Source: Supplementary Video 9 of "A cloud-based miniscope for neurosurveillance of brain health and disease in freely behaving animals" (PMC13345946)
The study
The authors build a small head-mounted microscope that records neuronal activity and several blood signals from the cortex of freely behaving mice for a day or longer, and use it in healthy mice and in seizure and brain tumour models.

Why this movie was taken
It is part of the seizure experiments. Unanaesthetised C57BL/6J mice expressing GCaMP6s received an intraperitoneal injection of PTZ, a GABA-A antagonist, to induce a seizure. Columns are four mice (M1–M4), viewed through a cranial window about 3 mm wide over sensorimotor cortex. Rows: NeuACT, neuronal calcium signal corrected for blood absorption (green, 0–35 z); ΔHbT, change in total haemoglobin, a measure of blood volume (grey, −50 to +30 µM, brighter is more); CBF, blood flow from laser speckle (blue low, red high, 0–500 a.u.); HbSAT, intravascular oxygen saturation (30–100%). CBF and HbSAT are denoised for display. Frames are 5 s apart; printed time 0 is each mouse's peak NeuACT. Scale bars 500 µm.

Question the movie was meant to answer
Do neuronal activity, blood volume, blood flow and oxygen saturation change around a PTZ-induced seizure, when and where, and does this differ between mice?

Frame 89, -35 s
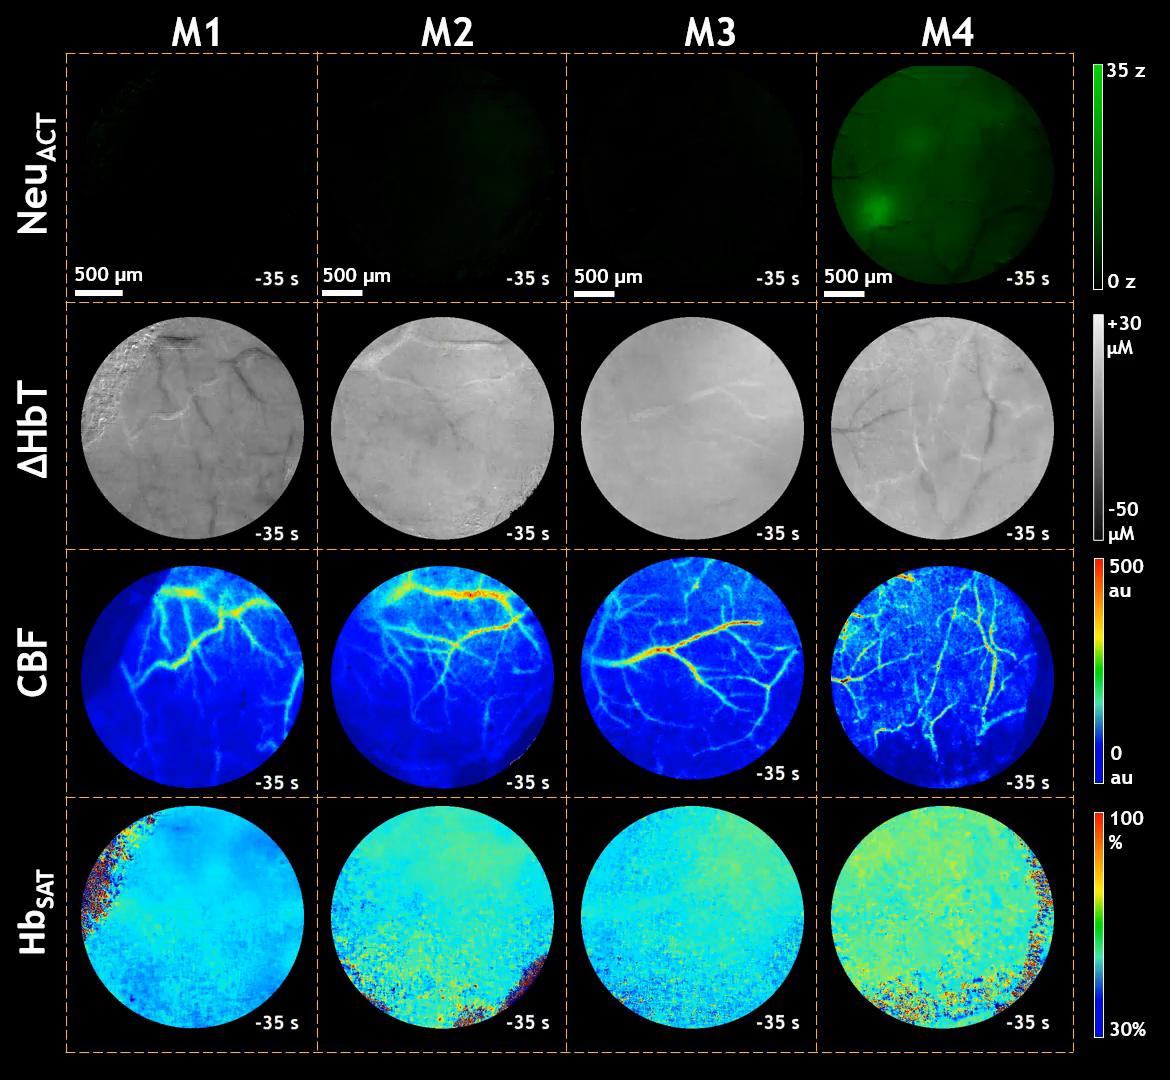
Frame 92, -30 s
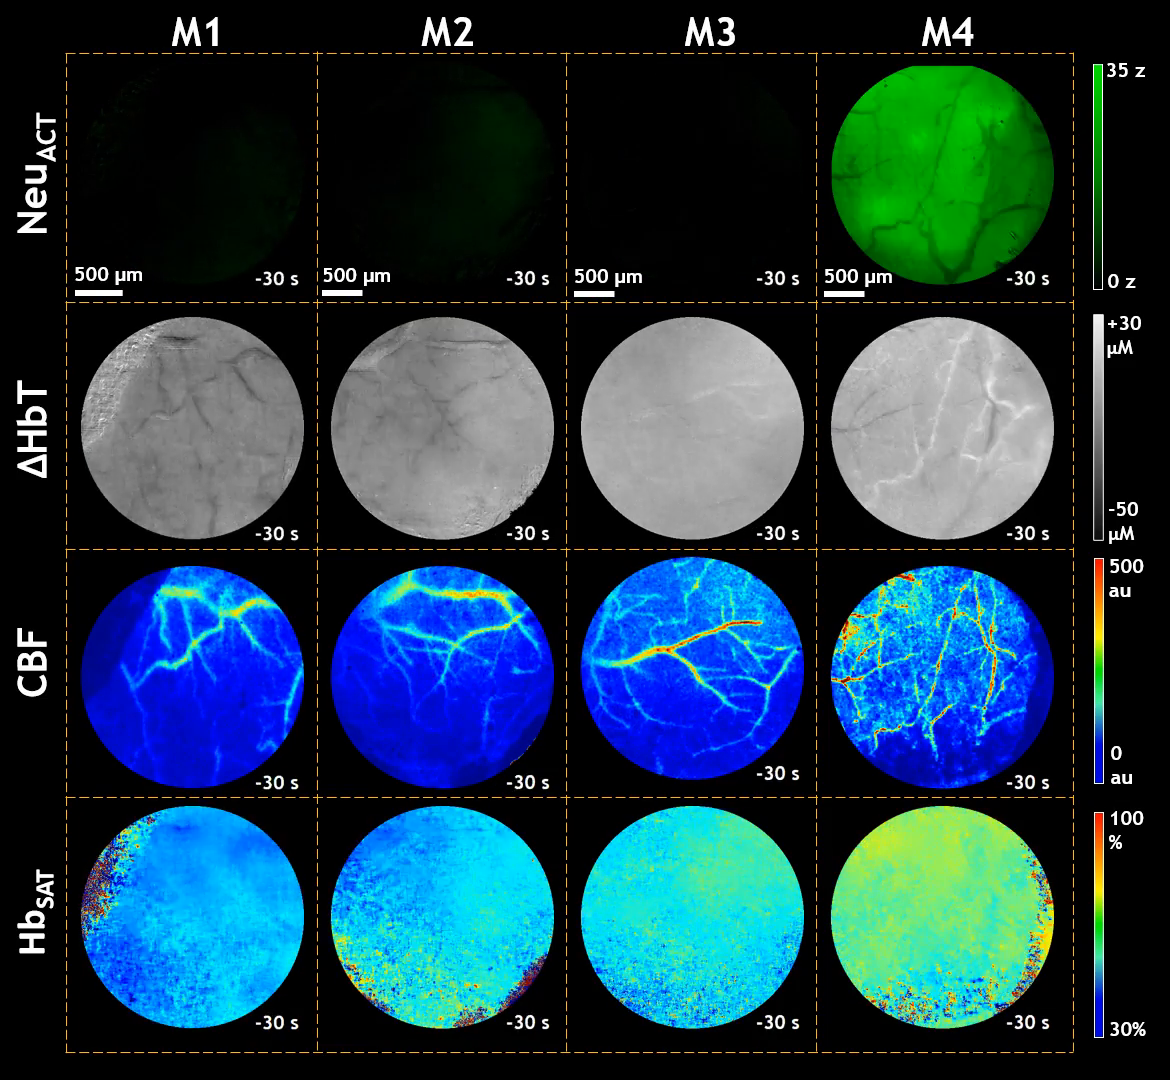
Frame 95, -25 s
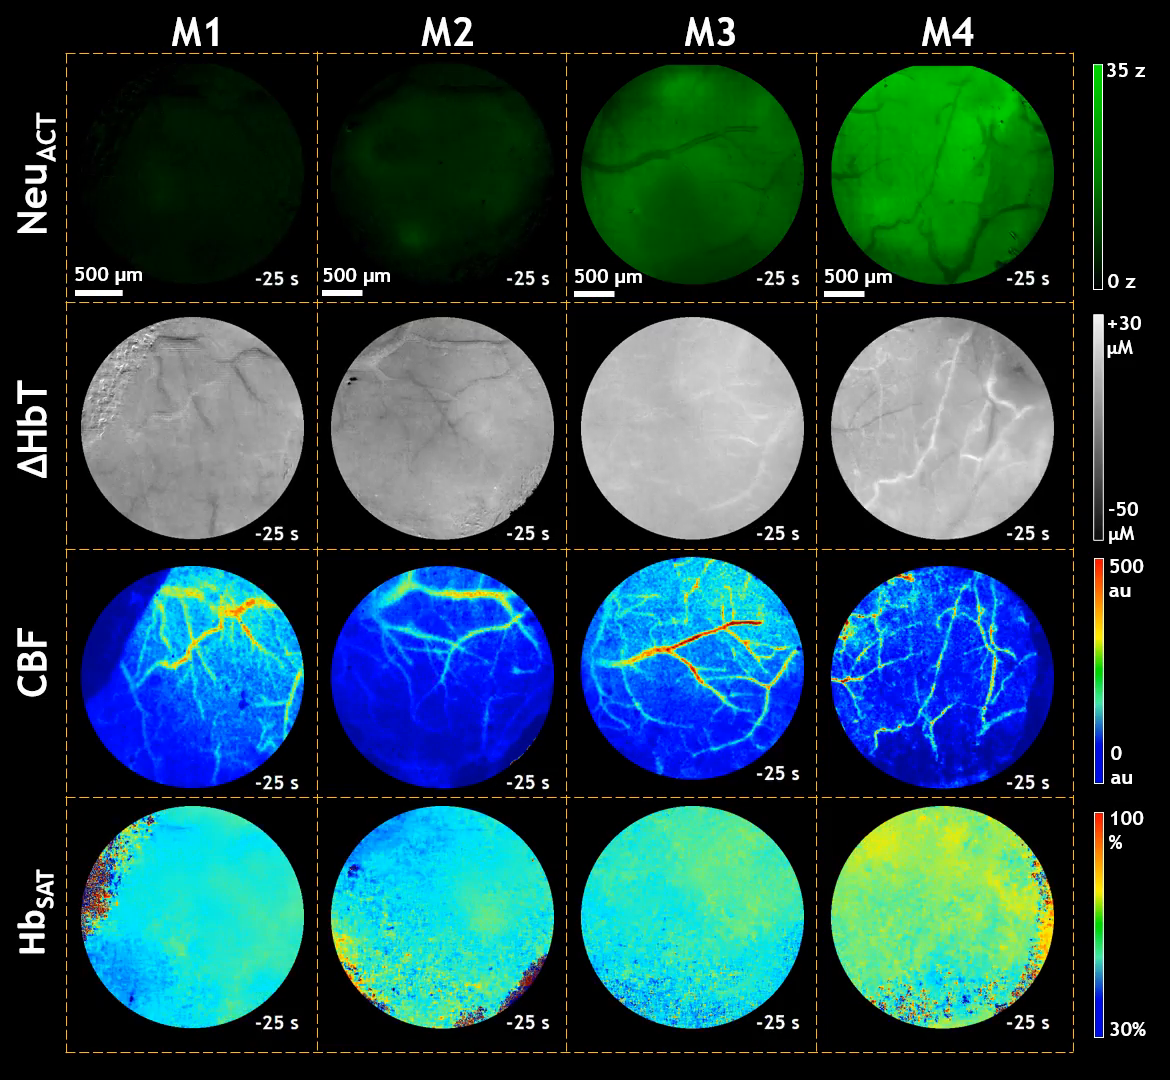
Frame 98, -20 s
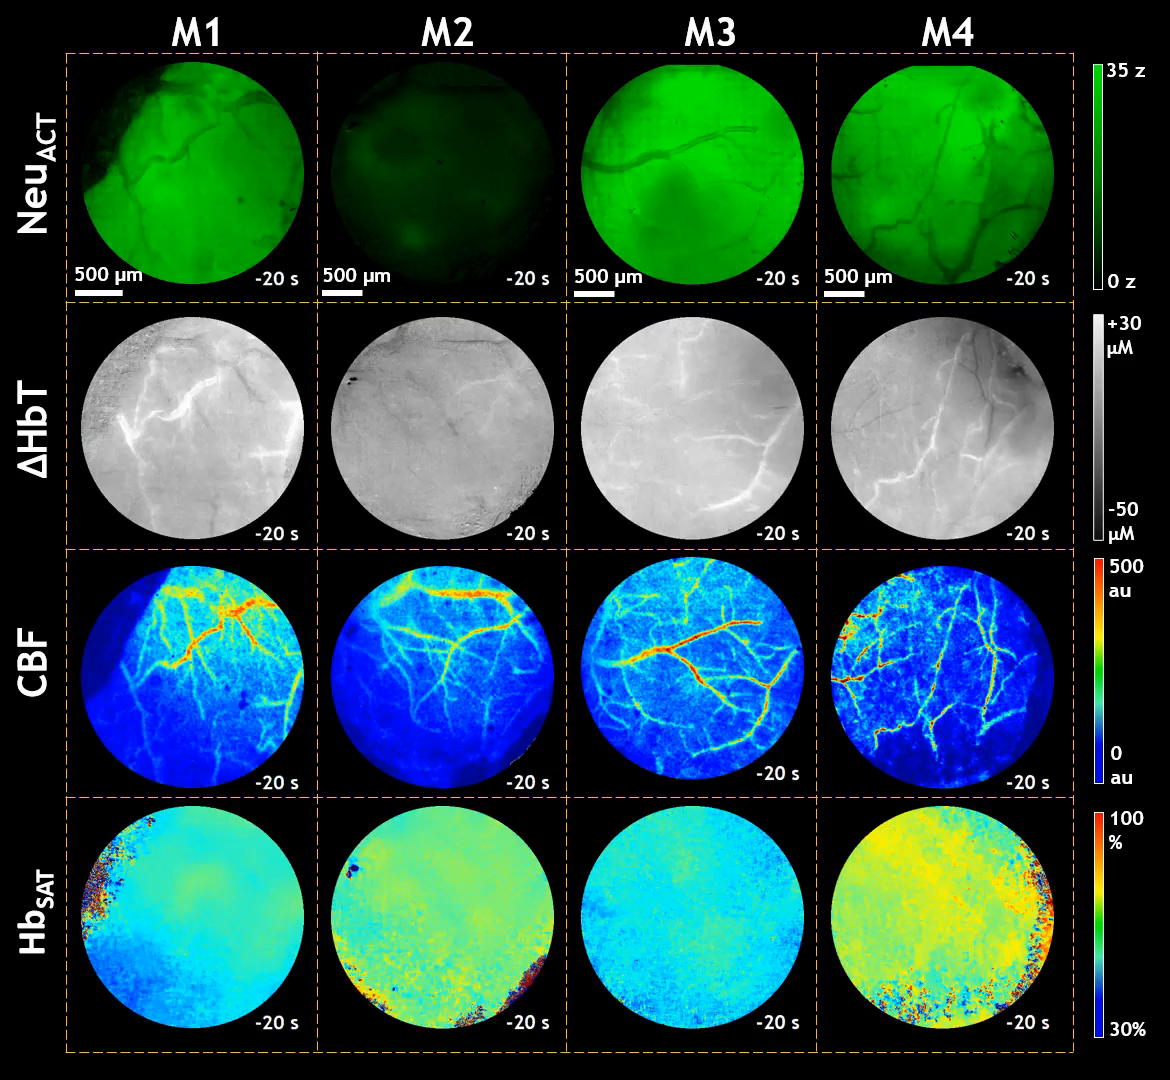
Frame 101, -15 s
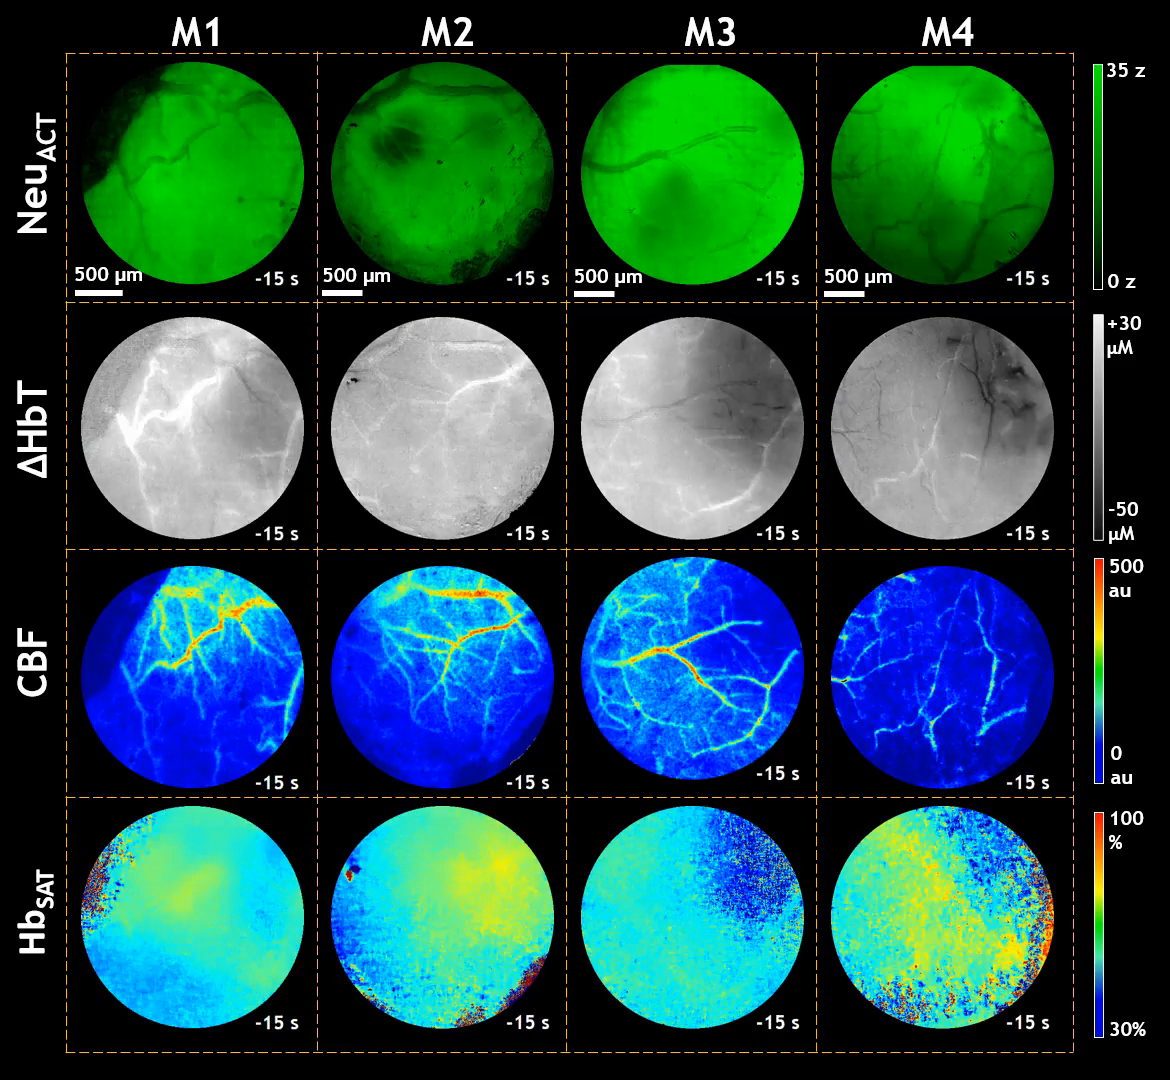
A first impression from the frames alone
Blood loss begins about one to two frames after each mouse's own ignition. Seen: broad discharge starts at about -35 to -30 s in M4, -25 s in M3, -20 s in M1 and -15 s in M2. The first sectoral blood loss follows at about -25, -20, -15 and -10 s. The order is kept and the delay is roughly 5-10 s in every mouse, although ignition times relative to peak differ by up to 20 s. Inference: ignition, or something starting with it, triggers the vascular failure after a fixed delay, such as potassium or adenosine build-up or depolarization of a vulnerable site. Slow oxygen exhaustion is less likely, because oxygen was still high or rising in much of M4 and M1 when the loss began.

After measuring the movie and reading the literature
Blood loss follows seizure start by seconds
In all seven recorded seizures from four mice, nerve cell activity rose almost everywhere in view and blood volume began to fall from one side roughly 5 to 10 seconds later, but the sampling is too coarse to say the delay is fixed and its cause was not tested.

Tests that would settle the cause are missing: no DC potential, no sub-5 s timing, no wider field. What follows is timing in seven seizures from four mice.

When a seizure takes hold of this patch of cortex, calcium rises across the window within one or two samples. Blood volume first rises, as in normal activity, then begins to fall on one side, and the fall crosses the field.

The reader's timing is right. With PTZ, first loss followed ignition by 8.9 s (M4), 4.7 s (M3), 5.2 s (M1) and 4.5 s (M2), in the stated order, 4 of 4. Three spontaneous seizures gave 7.1, 7.9 and 9.8 s. Ignition and front belong together better than chance pairings at two of three ignition thresholds; at the lowest the result is borderline. Flow falls in the same sector in 7 of 7, and no fall before ignition has that contrast.

'Fixed' is not earned. M2 alone spans 4.5 to 9.8 s, and thresholds move single values by several seconds. Channels are recorded in turn over a ~5 s cycle and interpolated. The delay also belongs only to the first sector: elsewhere it reaches 15-21 s because the loss travels. Half-fall times of blood volume fit a moving front in 7 of 7, at about 7-10 mm/min. The first pixels lie toward the right or upper-right rim, so the source may be outside the view.

Flow sweeps with volume in 6 of 7. In M4 flow drops everywhere at once, which fits a systemic or upstream fall as well as a local wave.

The case against slow oxygen exhaustion is fair but modest. Saturation just before loss was above its baseline median in 7 of 7, above the baseline maximum in only 2 of 7, and barely raised in M3. Tissue oxygen was not measured.

The best reading, inferred, is a travelling constriction linked to seizure-triggered spreading depolarization. The nearest known result is electrical: in PTZ rats, cortical depolarization follows seizure onset by 21-28 s whatever the seizure length (PMC13607438). A 4-AP study in awake mice saw blood volume rise through the seizure (PMC8343016), so this should not be extended to seizures in general.

The source shows the lag in Fig. 4, Extended Data Figs. 7 and 8 and Video 11 but, in the passages read, calls the changes coincident and gives no delay. What is left as new is the imaged delay and sweep of blood volume in these seizures.

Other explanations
1. Fixed local timer after ignition (potassium, adenosine), the reader's inference: 0.15. For: first-sector delay varies little. Against: within one window local delays run from about 5 to 15-21 s although ignition is almost simultaneous; ignition and front maps correlate weakly (r -0.22 to 0.46). No agent was measured.
2. Slow oxygen exhaustion: 0.1. Against: at the last sample before first loss, HbSAT in the early sector was above the pre-ignition median in 7 of 7 (M1 60 against 53, M2 70/60, M3 62/60, M4 65/55, M1 SP1 72/55, M2 SP1 62/55, M2 SP2 65/57) and above at least 90% of baseline samples in 7 of 7. It clearly exceeded the baseline maximum in only 2 of 7, and M3 was only 2 points up. HbSAT is intravascular, denoised for display, and shares channels with ΔHbT; tissue oxygen is unknown.
3. Systemic or upstream fall in perfusion (apnoea, blood pressure, convulsion): 0.25, raised because of M4. For: M4's flow drops everywhere at once. Against: in 6 of 7 both signals sweep in order. Breathing and pressure were not measured in the passages read.
4. Alignment artefact: 0.05. Order across mice depends on each mouse's peak; the delay itself does not.
5. Optical crosstalk: 0.03. CBF falls too, and ignition occurs while ΔHbT is rising or flat. NeuACT is divided by the green signal, so NeuACT changes at the front are unsafe.

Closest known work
PMC13607438 (opened), nearest: PTZ tonic-clonic seizures in awake rats; cortical SD about 21-28 s after onset whatever the seizure duration, occipital before frontal. Same: onset-locked delayed event. Differs: DC electrodes, no blood measure, longer delay, multifocal and near-simultaneous. Left as new: the imaged blood-volume loss, 4.5-9.8 s after ignition at its first visible sector, in seven mouse seizures.
PMC13285254 (opened in passages): no oxygen breakdown before seizure-linked SD in rat hippocampus. Differs: hippocampus, no vascular wave.
PMC7566700 (opened in passages): seizures constrict penetrating arterioles in awake mice for a long postictal period. Differs: no early wave timing in passages read.
PMC8343016 (opened in passages): awake mouse 4-AP focal seizures; HbT rises through the seizure. Runs against any claim about seizures in general.
PMC10541235 (opened in passages): laser speckle in rat 4-AP and PTZ seizures; no early sectoral loss in passages read.
PMC4336552: abstract only, not opened.

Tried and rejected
Went against the reading: M4's flow does not sweep; re-pairing test not significant at the 5 z threshold for n = 4 (0.083) and 0.050-0.076 for n = 7, where M1 SP1 gives 18-19 s, probably because a small earlier rise crosses 5 z; HbSAT exceeds its baseline maximum in only 2 of 7; M1 PTZ flow in the early sector rebounds to 122 au at +5 s while ΔHbT stays at -42 µM.
Corrected from the first version: spontaneous-seizure speeds of 10-15 mm/min came from a fixed drop threshold; by half-fall they are 8.6-10.3.
Nothing found: delay against NeuACT 5 s after ignition (Spearman -0.29, P 0.53) and against hyperaemic rise (0.43, P 0.34); n = 7 has little power. Pre-ignition falls in M1 and M4 (10th percentile about -22 µM in 10 s) are diffuse, contrast under 14 µM. A late NeuACT dip and rise at the front in some seizures was not pursued because blood correction confounds it. Display values saturate near 35 z and -50 µM and affect peaks more than onsets.
Could not be run: sub-5 s timing, DC recording, a wider field, healthy-day control at 5 s.

